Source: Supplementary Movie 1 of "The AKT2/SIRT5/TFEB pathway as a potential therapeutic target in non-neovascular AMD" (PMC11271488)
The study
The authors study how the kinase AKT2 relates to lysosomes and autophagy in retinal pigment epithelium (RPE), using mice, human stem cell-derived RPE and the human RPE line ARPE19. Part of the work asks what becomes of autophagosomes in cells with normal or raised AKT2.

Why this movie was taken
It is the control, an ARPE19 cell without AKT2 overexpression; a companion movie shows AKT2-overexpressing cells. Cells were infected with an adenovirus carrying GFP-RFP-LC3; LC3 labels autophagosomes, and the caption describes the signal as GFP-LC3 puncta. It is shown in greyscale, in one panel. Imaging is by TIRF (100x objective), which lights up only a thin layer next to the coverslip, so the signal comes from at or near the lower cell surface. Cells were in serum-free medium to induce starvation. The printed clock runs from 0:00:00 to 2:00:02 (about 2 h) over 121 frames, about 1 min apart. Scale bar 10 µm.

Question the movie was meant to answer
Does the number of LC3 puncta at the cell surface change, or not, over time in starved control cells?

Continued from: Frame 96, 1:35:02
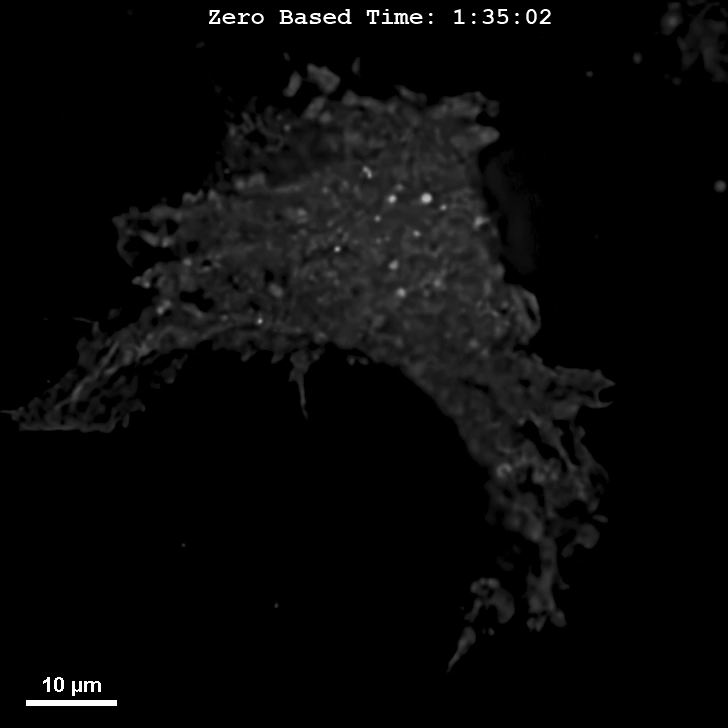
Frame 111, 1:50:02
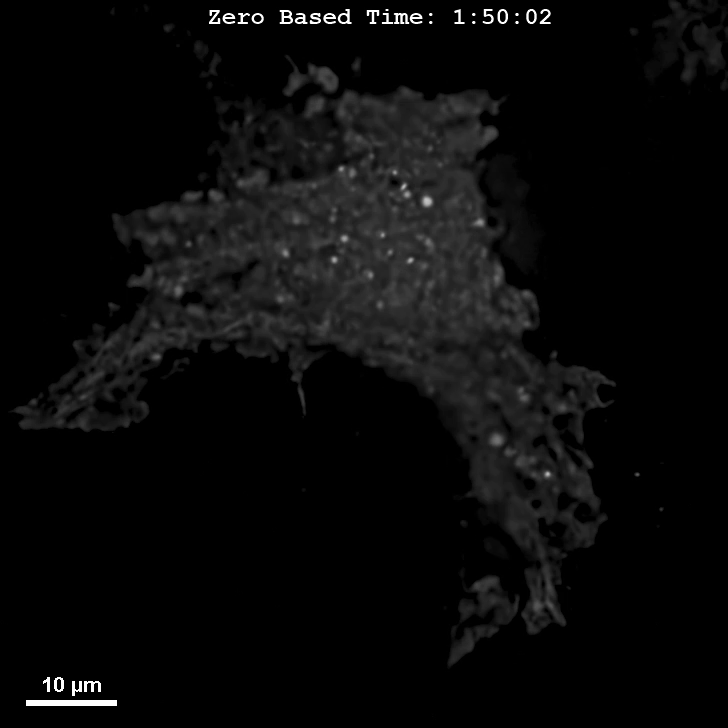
The starved cell again refreshes its basal LC3 puncta, from roughly ten bright ones between 1:36 and 1:45 to about fourteen at 1:46 to 1:49 and about twelve at 1:50, within the range of earlier swings and so still without a clear lasting gain. The long-lived site toward the straight side stays put for the full 15 minutes, nearly 40 since it became compact at about 1:11, while most of its neighbours change. It dims at 1:40, when the haze also vanishes, and again at 1:43, then recovers, so it probably shifts in depth; this argues against permanent quenching, unless a new autophagosome took the same place.

In the lower arm, the round body looks filled again from 1:36, almost 2 µm wide. It passes the stationary row of spots and is about 3.5 µm nearer the cell body by 1:45, then nearly stops and looks smaller. Since leaving its resting place at about 1:15 it has averaged roughly 0.3 µm per minute. In HEK293T cells, comparable vesicles run several micrometres within seconds (PMC8732932), so this pace suggests actin flow or heavily interrupted motor transport. It may be an amphisome or autolysosome, though a tight cluster remains possible.

The left side of the body becomes more continuous, probably by recontacting the coverslip.

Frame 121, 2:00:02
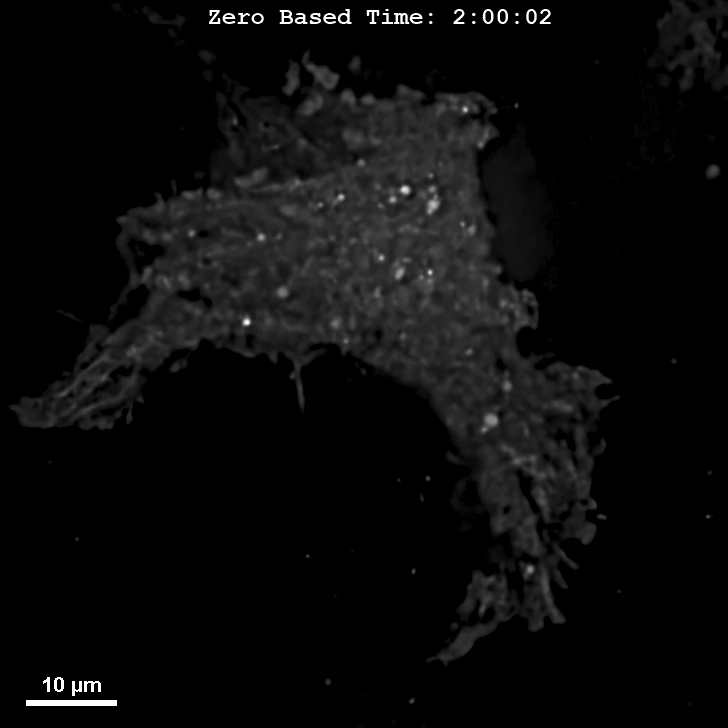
The starved cell ends the two hours still turning over its basal LC3 puncta without building them up: about twelve bright ones at 1:50, nearer twenty at 1:52, then about fifteen at 2:00. After the early rise, this control cell therefore fluctuates around a plateau, consistent with formation and arrival balancing loss, although puncta counts alone cannot measure flux.

The long-lived site toward the straight side reaches nearly 50 minutes. At 1:55 it looks like a short chain of small puncta, from 1:56 to 1:59 it is a single bright spot again, and at 2:00 an irregular group. This back and forth suits a lasting docking site where autophagosomes gather and exchange, although one organelle with neighbours passing close by would look similar. A bright punctum near the left concave margin stays within a few micrometres from 1:53, probably confined there.

The round body in the lower arm moves another 2 µm or so toward the cell body, mostly before 1:57, and now lies about 12 µm from where it rested until 1:15, supporting slow, intermittent inward transport or actin drift. The arms are more strand-like than at the start even in frames of similar haze, so adhesion remodelling probably adds to the effect of depth.

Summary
Starvation normally lowers mTORC1 activity, so the ATG machinery attaches soluble LC3 to growing autophagosomes. The completed organelles then usually fuse with lysosomes, where acid quenches GFP. In this ARPE19 cell, bright basal LC3 puncta in the body rise from about five at first to about ten within roughly five minutes, while the total including fainter specks stays near 25; existing specks brighten more than new ones appear. Bright puncta then fluctuate between about five and twenty-two, with peaks near 0:18, 1:00, 1:16 to 1:19, 1:23 and 1:52, ending near fifteen at 2:00. A diffuse LC3 pool remains throughout. Most puncta move or turn over within minutes, neighbours touch and part without visibly merging, and a few sites persist for tens of minutes. Formation and arrival therefore seem roughly balanced by loss, probably through acidification, degradation or movement deeper; none of these was seen directly. Cell brightness, lacy texture and the haze beside the cell flicker together, so imaging depth explains much of the minute-to-minute perforation. Beneath that, the arms become more strand-like over two hours, probably through adhesion remodelling.

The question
Partly answered. After the early rise, LC3 puncta at the lower surface show no clear sustained build-up or depletion: bright ones average about eleven from 0:11 to 0:59 and thirteen from 1:00 to 2:00, less than the swings of three or so around each, and the trend after 0:10 cannot be told from zero. A small upward drift cannot be excluded. The early minutes' low count is matched by a dip to five or six at 0:56 to 0:57. These counts come from one cell and depend on a brightness threshold. Dim puncta follow imaging depth; bright ones do so much less. A steady number also cannot distinguish rapid formation and clearance from slow turnover. In the companion AKT2 cell, counted the same way, puncta rise over the two hours, mostly dim ones, but one cell of each kind cannot show that AKT2 is the cause; replicate cells are needed.

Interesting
First, a round LC3-positive body about 1.5 µm wide rests in the lower arm until 1:15, then travels about 12 µm toward the cell body by 2:00, passing structures that stay put. It averages roughly 0.3 µm per minute with pauses, far slower than free motor runs. It may be an amphisome or autolysosome carried by actin flow or an often-stalled motor. Movement is fairly certain; identity is not. Test: GFP/RFP ratio, LAMP1 and Rab7 labelling, and dynein or actin inhibition.

Second, a site near the straight side keeps LC3 signal for nearly 50 minutes from about 1:11, alternating late on between one spot and a small group, and an upper-central punctum lasts from 0:55 to about 1:27 while drifting a few micrometres. These could be docking or assembly sites; moderate confidence. Test: faster two-colour TIRF with lysosome, ER or microtubule markers, then microtubule depolymerisation.

Third, bright puncta surge and fall within minutes with little relation to the haze, although dimmer ones do follow it. This may reflect exchange with deeper cytoplasm or pulses of clearance; low to moderate confidence. Test: alternate TIRF with volumetric imaging, using a membrane reference, with and without bafilomycin A1.

